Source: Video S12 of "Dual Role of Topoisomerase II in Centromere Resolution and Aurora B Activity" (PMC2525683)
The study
The authors use RNAi, inhibitors and live confocal microscopy, mainly in Drosophila S2 cultured cells, to ask what topoisomerase II does in chromosome segregation and how this relates to cohesin, the complex that links sister chromatids.

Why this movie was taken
It is the comparison with cohesin depleted alone, set beside films of cells depleted of both topoisomerase II and RAD21. Here S2 cells were treated with double-stranded RNA against RAD21, a cohesin subunit (96 h in the caption; a related figure legend says 72 h). Left panel: merge of histone RFP-H2B (red, chromatin) and CID-GFP (green, centromeres). Right panel: CID-GFP alone, in white. Each Z-stack covers 10 µm in ten optical sections. The printed clock runs from 0 to 64 min over 65 frames, so about 1 min per frame. The caption calls time 0 anaphase onset, but this may be carried over from other captions; the stage at the start is uncertain. No scale bar is visible in the frames shown.

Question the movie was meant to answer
How do chromosomes and centromeres behave over time in a mitotic cell depleted of RAD21?

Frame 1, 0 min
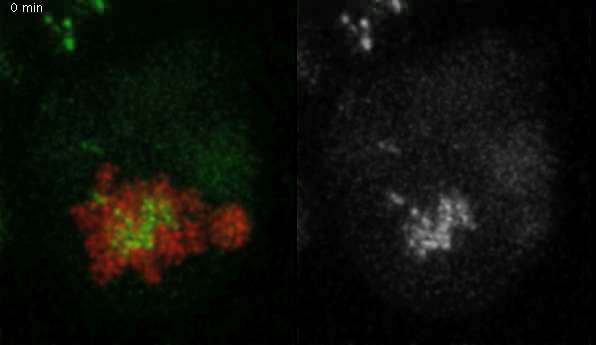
This Drosophila S2 cell is in mitosis but has not yet visibly parted its chromosomes. RFP-H2B marks its chromatin, and CID-GFP marks CID, the centromeric histone H3 variant on which kinetochores are built. Normally cohesin, whose ring is closed by RAD21, holds sister chromatids together, so sister kinetochores pulled toward opposite poles build tension, biorient and align. Separase then cuts RAD21 and the sisters part at anaphase. DNA catenation, which topoisomerase II resolves, can also link sisters. Depleting RAD21 alone asks how chromosomes behave when topoisomerase II is present but cohesion is weakened, with sisters expected to come apart early and lose stable biorientation.

Here the condensed chromosomes form one rosette, with most CID foci crowded in its interior, arms projecting outward, and one centromere set apart at the rosette's edge in its own chromatin lobe. That fits prometaphase, or a plate seen end-on, better than anaphase, since no two centromere groups are moving apart. The foci are too crowded to tell paired sisters from single ones. A rounded chromatin mass beside the rosette carries no clear CID focus; it may be a displaced chromosome, arm material or a fragment. A faint CID streak lies off the main chromatin, perhaps a stray centromere. The bright foci at the edge probably belong to a neighbouring cell.

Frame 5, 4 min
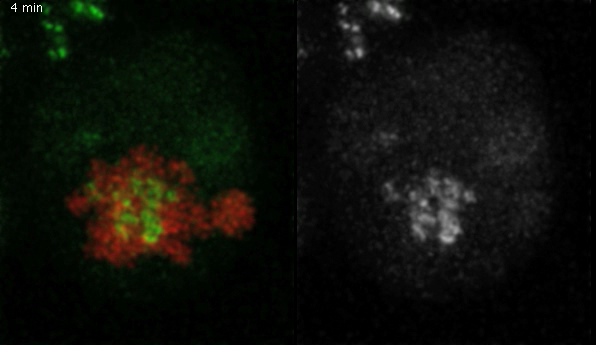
The chromosomes are still jostling on the spindle and have not begun anaphase: over four minutes the CID foci shuffle within the rosette, from a dense slanting cluster to a looser group with gaps, yet no two sets move toward opposite poles. In a normal S2 anaphase, sisters would be well apart by now, so clock 0 is very unlikely to be anaphase onset. Kinetochore microtubules are probably pushing and pulling the centromeres while the arms trail outward and shift. Spreading foci could reflect sisters losing their link, but reorientation in depth would look similar, and single sisters cannot be followed.

The rounded chromatin mass stays beside the rosette, still without a clear CID focus. A thin chromatin link now joins the two, favouring an extended arm or attached chromosome over a free fragment. The faint CID patch persists but shows no detectable H2B, which weakens my suggestion of a stray centromere.

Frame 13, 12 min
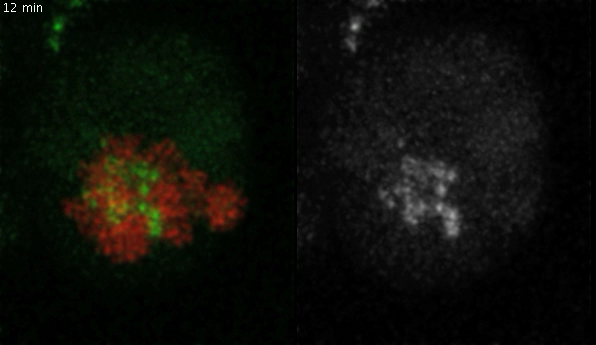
The chromosomes remain in a prometaphase-like state: twelve minutes in, the centromeres are still being rearranged without being segregated. The CID foci loosen from a compact cluster into a brighter, irregular row and a dimmer, more dispersed group beside it. The gap between these groups was already hinted at earlier and does not widen steadily, so this is not poleward anaphase movement. One outlying centromere, lying with its own chromatin at the rosette's edge, becomes continuous with the spreading group after about 8 min. It may have been drawn inward, or its neighbours may have moved out to meet it.

Kinetochores are probably changing their microtubule attachments without settling into stable biorientation, and unsatisfied attachments may be keeping the spindle checkpoint active. Premature loss of sister cohesion could explain this, but slow alignment of still-paired sisters would look similar. The chromatin mass on the opposite side stays tethered, so this attachment is persistent. The faint CID patch without H2B fades, further weakening the stray-centromere idea.

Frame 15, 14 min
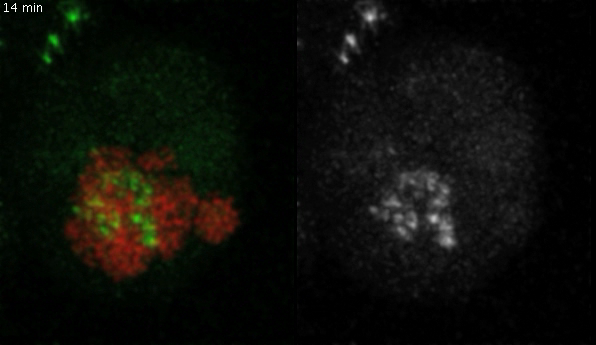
The chromosomes are still in a prometaphase-like state, with the centromeres now settling into an open, horseshoe-shaped arrangement. By 14 min, CID resolves into more discrete foci, bordering a CID-poor centre that is filled with H2B-marked chromatin. The bright row and the dimmer group remain joined at one end, and the distance between them barely grows, so this is small-scale rearrangement rather than anaphase. Kinetochore microtubules are probably drawing neighbouring centromeres slightly apart, although tilting of the chromosome group would give a similar view. More separate foci would fit loosened sister cohesion, but cannot establish it, because sister pairs remain unidentifiable.

At the rosette's edge, a small lump of chromatin without a clear CID focus becomes more distinct from its neighbours, probably a chromosome arm swinging outward. The larger outlying mass looks almost detached at 13 min, then abuts the rosette again at 14 min. I called it persistently tethered, which was too firm: any link is thin or intermittently visible, and simple contact remains possible.

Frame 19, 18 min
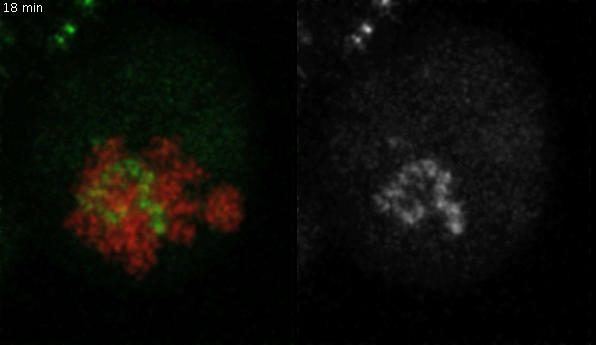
The chromosomes are still held in a prometaphase-like state, with their centromeres gathered inward and their arms increasingly splayed outward. The CID horseshoe persists, its foci merging into a nearly continuous arc with a short tail, and its two sides draw no farther apart, so segregation has not begun. Centromeres facing inward with arms radiating out would fit chromosomes ringed around a spindle seen roughly end-on, or around a single pole; without labelled microtubules this is a guess.

By 18 min, deeper clefts separate the H2B-marked arms at the rosette's edge. Polar ejection forces, from microtubules and chromokinesins, probably push arms outward. Loosened arm cohesion could add to the splaying, but neighbouring chromosomes parting would look the same.

The outlying mass appears linked at 15 min, separate at 16, touching at 17 and nearly separate at 18, so its connection remains unresolved. Faint CID signal reappears beside a chromatin lobe from 16 min; my dismissal of a stray centromere was premature, though it remains unproven.

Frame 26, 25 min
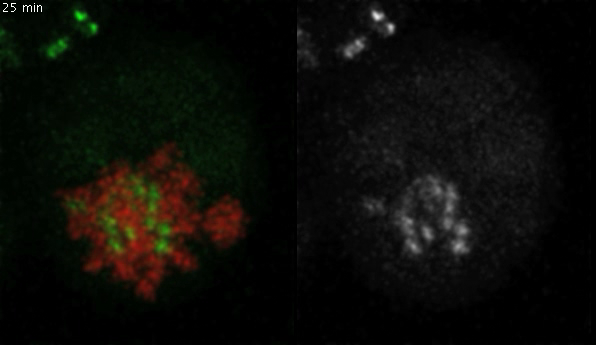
The chromosomes are still unsegregated at 25 min, but one centromere group has now parted from the rest. From about 22 min, CID signal extends from the dimmer side of the horseshoe, and by 25 min it lies alone near the tip of a pointed chromatin lobe, where it resolves into two small, closely spaced foci. The other lobe tips carry no clear CID, so this looks like a centromere leading its chromosome outward, probably pulled by kinetochore microtubules. The main group also shifts away from it, and accounts for at least half of the widening gap, so the centromere is partly being left behind. The two foci could be sisters of one mono-oriented chromosome, or two unrelated centromeres.

The remaining centromeres resolve into two rows joined at one end. These rows are no farther apart than before, and many arms project outside them rather than trailing between them, which argues against anaphase. Seven more minutes without segregation fits continued checkpoint arrest. The outlying chromatin mass remains nearly separate and without clear CID.

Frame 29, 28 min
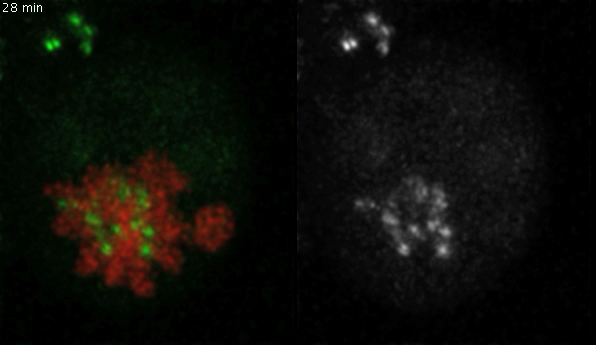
The chromosomes remain unsegregated at 28 min, and the centromere group that had parted from the rest is no longer pulling ahead. Its CID signal stays in its chromatin lobe and sharpens into two foci of similar brightness, in line with the main group and somewhat farther apart than at 25 min, while the gap to that group holds or narrows slightly. Most of the small displacement is shared by the chromosomes and the cell outline, so the cell is mainly drifting. The widening between the two foci would fit sister kinetochores pulled in opposite directions across a remaining link, with forces on the chromosome now balanced, though two separate centromeres lying close together would look the same.

The remaining centromeres resolve into more separate foci, with two lying between the rows, and the rows' free ends draw slightly closer. That looks like local reorientation, and further weakens any reading of the rows as separating sister sets. The outlying chromatin mass is compact and rounded, without clear CID; its thin link still comes and goes.

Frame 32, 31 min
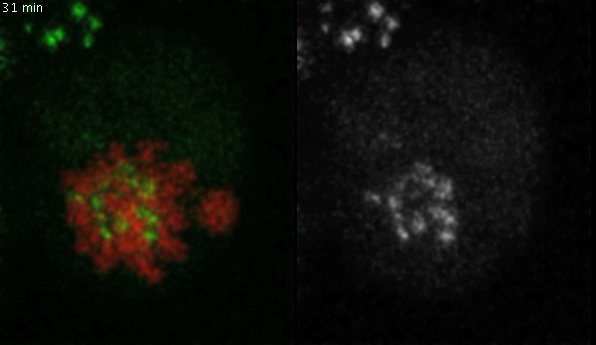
The chromosomes are still unsegregated at 31 min, and the centromere group that had parted from the rest is now drawing back toward them. Its CID signal lies closer to the nearest row, its two foci can no longer be told apart from 30 min, and the pointed H2B-marked lobe around it shortens and blunts. These changes are relative to the main group, so cell drift alone does not explain the return. Kinetochore pulling may have weakened or switched direction, letting a surviving sister link relax and pull it back. Separate sisters recaptured by other microtubules could do the same, and tilting could shorten the lobe and overlap the foci in projection.

The other centromeres keep their open horseshoe. One inner focus now lies closer to the row away from the returning centromere, while the rows' free ends stay about equally far apart, so the slight narrowing I noted at 28 min was not progressive. Back-and-forth movement without segregation still fits unstable attachments and a prolonged checkpoint arrest. The outlying mass shows no clear link at 31 min but keeps pace with the drifting chromosomes.

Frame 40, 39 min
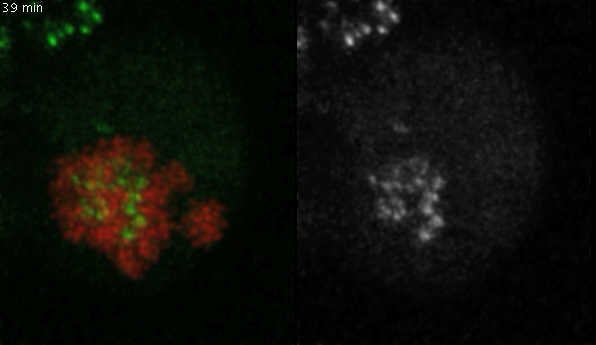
The chromosomes are still unsegregated at 39 min, and the centromere that had strayed has rejoined the others. Its CID signal becomes continuous with the main group by about 34 min, and it now lies deeper inside the H2B-marked chromatin. The excursion was therefore reversible, unlike normal anaphase movement. Changing microtubule attachment could explain it, whether this is a lone sister or a still-paired chromosome.

The bright centromere row stays extended, while the opposite group gathers into a shorter cluster. They lie no farther apart, which again fits unstable attachment and a checkpoint still unsatisfied. The chromatin edge becomes smoother as several arms shorten or fold in, so the earlier splaying was not progressive; rotation could also hide arms.

The outlying chromatin mass, clearly separate around 34 min, lies close to the rosette again by 38–39 min, with at most a faint link. A weak CID streak without H2B reappears outside the chromosomes, which makes a stray centromere less likely.

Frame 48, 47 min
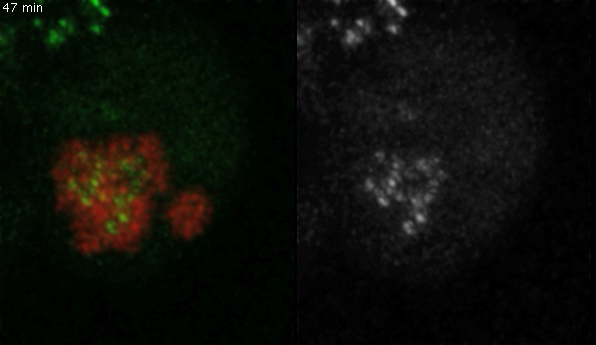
The chromosomes are still unsegregated at 47 min, and their centromeres keep trading places instead of sorting into two sets. The CID horseshoe closes into a rough ring with a short tail by 43–44 min, then opens by 47 min into a branched, roughly V-shaped array of more discrete foci. The formerly bright row loses its prominence while foci on the opposite side sharpen, so the two "rows" I followed were probably not stable groups. Changing kinetochore attachments could drive this, though rotation of the whole chromosome group through depth could contribute. More discrete foci would fit separated sisters, but pairs still cannot be identified.

The H2B-marked chromatin shrinks in outline by about an eighth between 44 and 47 min, as the pointed lobe blunts and the arms facing the outlying mass draw in; another arm juts out at 46 min but is less distinct a minute later. It does not brighten as it shrinks, and the outlying mass keeps its brightness, so bleaching is unlikely; some arms may be turning out of the imaged depth or behind others, rather than packing more tightly. The outlying mass moves inward too, yet a gap remains, with no clear link or CID focus. The chromosomes remain condensed, so neither anaphase nor mitotic exit is visible.

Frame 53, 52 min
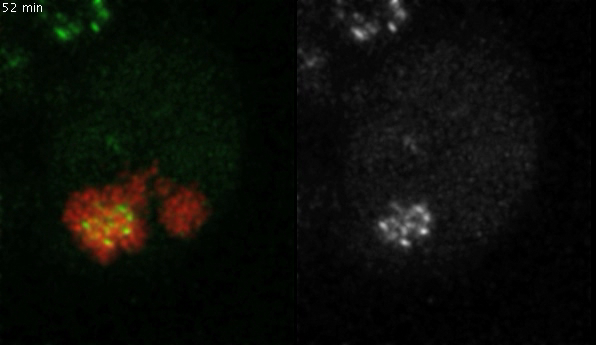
The chromosomes now make their first sustained, directional movement: their centromeres converge toward one side of the cell, which looks like an anaphase-like poleward movement toward a single pole. From about 49 min the CID foci draw in from the far side of the array while those nearest the cell edge barely move, leaving a tight cluster by 52 min whose spread is about a third smaller. The H2B-marked chromatin compacts around it and brightens, with an arm trailing behind. Shortening kinetochore microtubules would produce this, and the checkpoint may finally be satisfied or slipping. No second CID group moves the opposite way, and the cell has not visibly elongated or furrowed, so collapse onto one pole without anaphase remains possible, as does a sister set outside the imaged depth.

The outlying mass stays behind without clear CID, as an unattached chromosome or arm material might. A chromatin strand nearly joins it to the trailing arm at 50–51 min, then thins to a gap.

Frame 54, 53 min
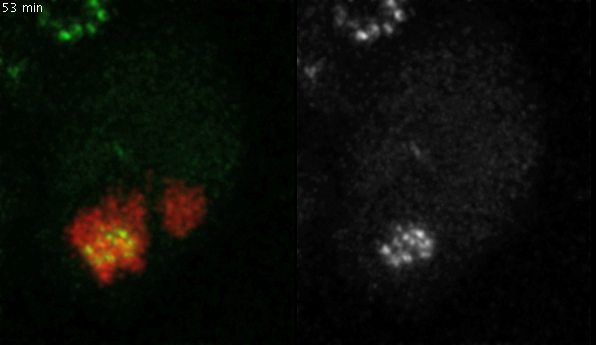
The centromeres continue toward the cell edge and the cell begins to lengthen with them, which strengthens the anaphase-like reading. In one minute the CID cluster advances by roughly a tenth of the cell's width, while the neighbouring cell's centromeres barely move, so field drift does not explain it. The cell border ahead of the cluster pushes forward by about the same amount while the opposite border does not follow, so the cell is elongating, though I see no furrow. The centromeres therefore come no closer to the border, and spindle or cell elongation may carry them as much as kinetochore pulling does. Two blunt H2B-marked arms point back toward the cell centre, as expected when kinetochores lead and arms drag, but some chromatin still lies ahead of the centromeres.

Still no second CID group moves the opposite way, so collapse toward one pole remains possible, as does an unseen sister set. The outlying mass does not follow: it shifts slightly inward and becomes more angular, without clear CID. Its widening separation suggests that it lacks effective attachment to this pole. The faint CID streak, still without H2B, sharpens but does not join the centromeres.

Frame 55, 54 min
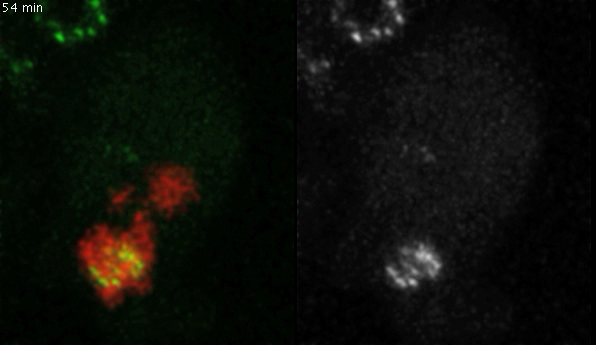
The centromeres keep moving toward the cell edge as the cell elongates, while chromatin left behind now shifts the opposite way, making this look more like a disordered anaphase. The CID cluster advances about as far as in the previous minute and resolves into two short arcs. A pointed H2B-marked arm trails from it toward the cell centre, as kinetochore pulling would produce, though some chromatin still lies ahead of the centromeres. A rounded lobe of cytoplasm bulges out ahead of the chromosomes within this minute. In other animal cells the poles lose cortical actomyosin as the anaphase spindle elongates (PMC8490981), which could let this side give way; nothing here reports the cortex. No furrow is visible.

The outlying mass moves away from this group, and a small separate piece of chromatin becomes visible beside it, near the tip of the trailing arm. That piece may be an arm end left behind, a lagging chromosome, or material rising into the imaged depth. The retreat suggests the mass is being pulled or carried toward the other side, as spindle elongation might do. Yet it has no clear CID, so I cannot call it the second sister set. The faint CID streak breaks into a few specks on that far side, still without H2B, so opposite-pole centromeres remain unproven.

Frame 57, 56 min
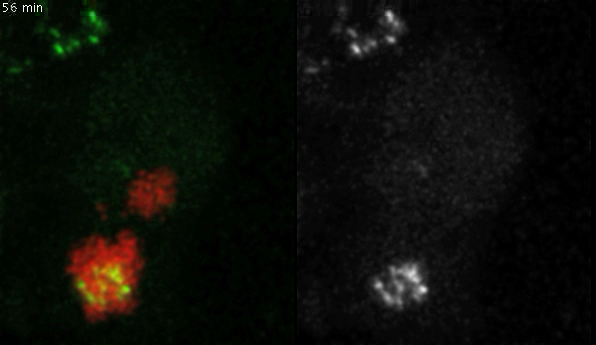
The anaphase-like movement is slowing, as the centromeres close up to the leading side of their chromosomes and the cell becomes longer and narrower. The CID cluster shifts outward again, but by less each minute, and the neighbouring cell's centromeres move partly the same way, so much less of this step is true poleward travel. Both flanks of the cell draw inward, with its middle tapering toward the chromosomes, as in a cell elongating before it furrows, though no sharp notch is visible yet. Within the H2B-marked mass, less chromatin lies ahead of the centromeres and the trailing arm blunts. This fits kinetochores nearing a pole and arms being gathered in, although rotation could add to it.

The distance from the centromeres to the outlying mass grows mostly by 55 min, then nearly levels off. The mass does not clearly retreat further, which weakens my suggestion that it was being pulled to the other side. The small chromatin piece dwindles to a speck without visibly joining either group, so it probably left the imaged depth.

The faint CID streak stays near the outlying mass but does not overlap its H2B. The cell's elongation makes plain collapse toward one pole less likely, but with no second centromere set and no definite furrow it remains possible.

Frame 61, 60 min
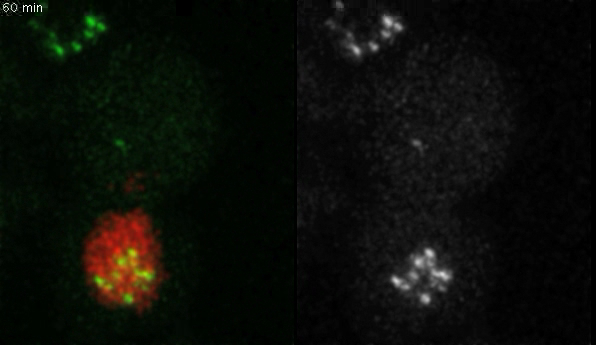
The cell begins to divide as the chromosomes coalesce into one rounded mass, so it is now leaving mitosis. Faint cytoplasmic CID-GFP shows a notch in the cell's free flank at 57 min that holds as a waist to 60, roughly two-thirds as wide as the far lobe. This is most likely a cleavage furrow, and favours mitotic exit with one-sided segregation over a simple collapse toward one pole. From 57 to 60 min the H2B-marked arms merge into a smoother oval about a fifth larger, while the CID foci spread apart within it but stay biased toward the leading side. This could be early telophase decondensation and nuclear reassembly, though arms simply packing together would look similar without an envelope marker. After 58 min the chromosomes stop moving outward and shift back toward the waist, which moves the same way, so the dividing cell is probably changing shape around them.

The outlying mass stays on the far side of the notch, dims gradually, then almost disappears by 60 min as the waist reaches it. In fly embryos with cleaved Rad21, chromatids left at the equator are cut by the furrow (PMC2258333). Cutting is not visible here; chromatin would hardly dissolve in a minute, so the mass probably left the imaged depth. The CID streak sharpens into a small spot in the far lobe, still without H2B, so no second centromere set is established.

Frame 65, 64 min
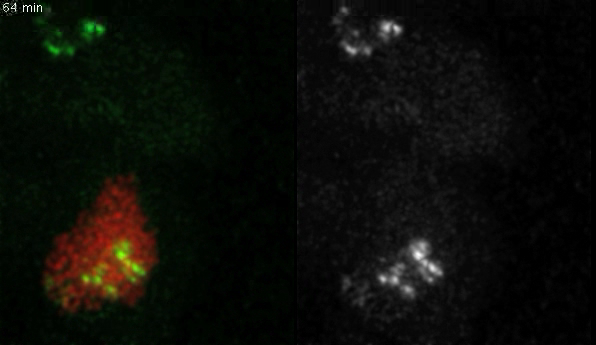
The chromosomes lose the rounded form they took at 60 min, and more chromatin with its own centromeres joins the view. A dim H2B patch appears beside the main mass at 62 min, brightens with CID foci at 63, when its outline already merges with the main mass, and has fainter, more diffuse CID by 64. Chromatin cannot be made that fast, so this material probably entered the imaged depth. Its arrival brings the H2B signal in view back to near its prometaphase level at 63 min, after a fall of about a quarter around 45–52 min, so it may be chromosomes of this cell that had been out of view. That is weak evidence, because overlap also changes the total; another cell's nucleus remains possible, though the neighbour whose centromeres are visible shows no clear H2B. The patch lies on the same side of the waist, so it does not show segregation to opposite poles.

The original mass tapers toward the waist, so my reading of telophase rounding was premature; trailing arms or the vanished outlying mass may form the taper. The CID streak fades too. The waist has now lasted from 57 to 64 min, which supports a furrow, but completed division is not shown. Overall, this RAD21-depleted cell shows long, unstable centromere rearrangement, then apparently one-sided movement with furrowing, and sister separation itself stays unresolved.

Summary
Cohesin, closed by RAD21, normally holds sister chromatids together so that their kinetochores pull against each other, align and satisfy the checkpoint before anaphase. In this RAD21-depleted S2 cell, the chromosomes stayed condensed and unsegregated from 0 to about 48 min, far longer than an anaphase lasts; in the untreated control film the sister sets are far apart within about 4 min of anaphase onset. Clock 0 is therefore very unlikely to be anaphase onset. The centromeres kept rearranging: a cluster at 0 min, a horseshoe by 14–18, a rough ring by 43–44 and a branched array by 47. One small centromere group strayed outward from about 22 min and rejoined the others by about 34. Unstable kinetochore attachment with an active checkpoint probably explains this. From about 49 to 56 min the centromeres converged and moved toward one side of the cell, at up to about a tenth of the cell's width per minute, while a separate chromatin mass stayed behind. The cell elongated from 53 min and a waist, most likely a cleavage furrow, appeared at 57 and persisted to the end. The chromosomes packed together by 60 min, and more chromatin entered view at 62–64.

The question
The movie answers this partly. The centromeres shuffle without forming a stable plate or sorting into two sets for about 48 min (frames at 18, 39 and 47 min), and one group makes a reversible excursion (25–39 min). They then move together to one side (49–56 min, clearest at 53) as the cell elongates and furrows, with no second H2B-marked centromere set in the far lobe. This fits weakened cohesion and poor biorientation, followed by abnormal mitotic exit. It resembles fly embryos whose Rad21 is cleaved: chromosomes fail to form a plate, high BubR1 and cyclin B mark a transient arrest, and chromatids detach, reorient and move between poles before a delayed exit (PMC2258333). Unlike that study, this movie does not show when, or whether, sisters separated, because pairs cannot be securely identified. Slippage and a sister set outside the imaged depth remain possible; collapse toward one pole is less likely given the elongation and furrow. One cell, without a labelled spindle, cannot establish cause.

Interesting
1. An outlying chromatin mass, with CID no higher than the cytoplasm, stays beside the chromosomes from 0 min, is left behind at 53 min and almost disappears at the waist by 60. It could be an acentric fragment, arm material or a chromosome whose centromere is hidden. Its presence is certain, its identity is not. Deeper stacks with kinetochore and chromosome-specific labels would test this.

2. The centromeres move to one side together after long disorder, and the cell then furrows with no centromere-bearing chromosomes visible in the far lobe. This could be one-sided anaphase, or slippage out of arrest with the chromosomes already at one pole. I am confident of the movement and fairly confident of the furrow, but not of their cause. The H2B signal falls by about a quarter around 45–52 min and recovers near 63, so some chromatin may have been out of view. Imaging tubulin, centrosomes and cyclin B through the whole cell depth would separate these.

3. The strayed centromere group shows two foci that widen at 27–29 min and then merge as it returns. That could be a sister pair stretched across a remaining link, or two unrelated centromeres overlapping by chance. Confidence is low. Marking one chromosome's centromere would settle it.

4. A faint CID streak without detectable H2B recurs in the cytoplasm and lies in the far lobe by 60 min. It could be a CID-GFP aggregate, reporter on spindle or midzone structures, or, less likely, a stray centromere. Confidence is low. CENP-C and tubulin staining, with a GFP-only control, would help.

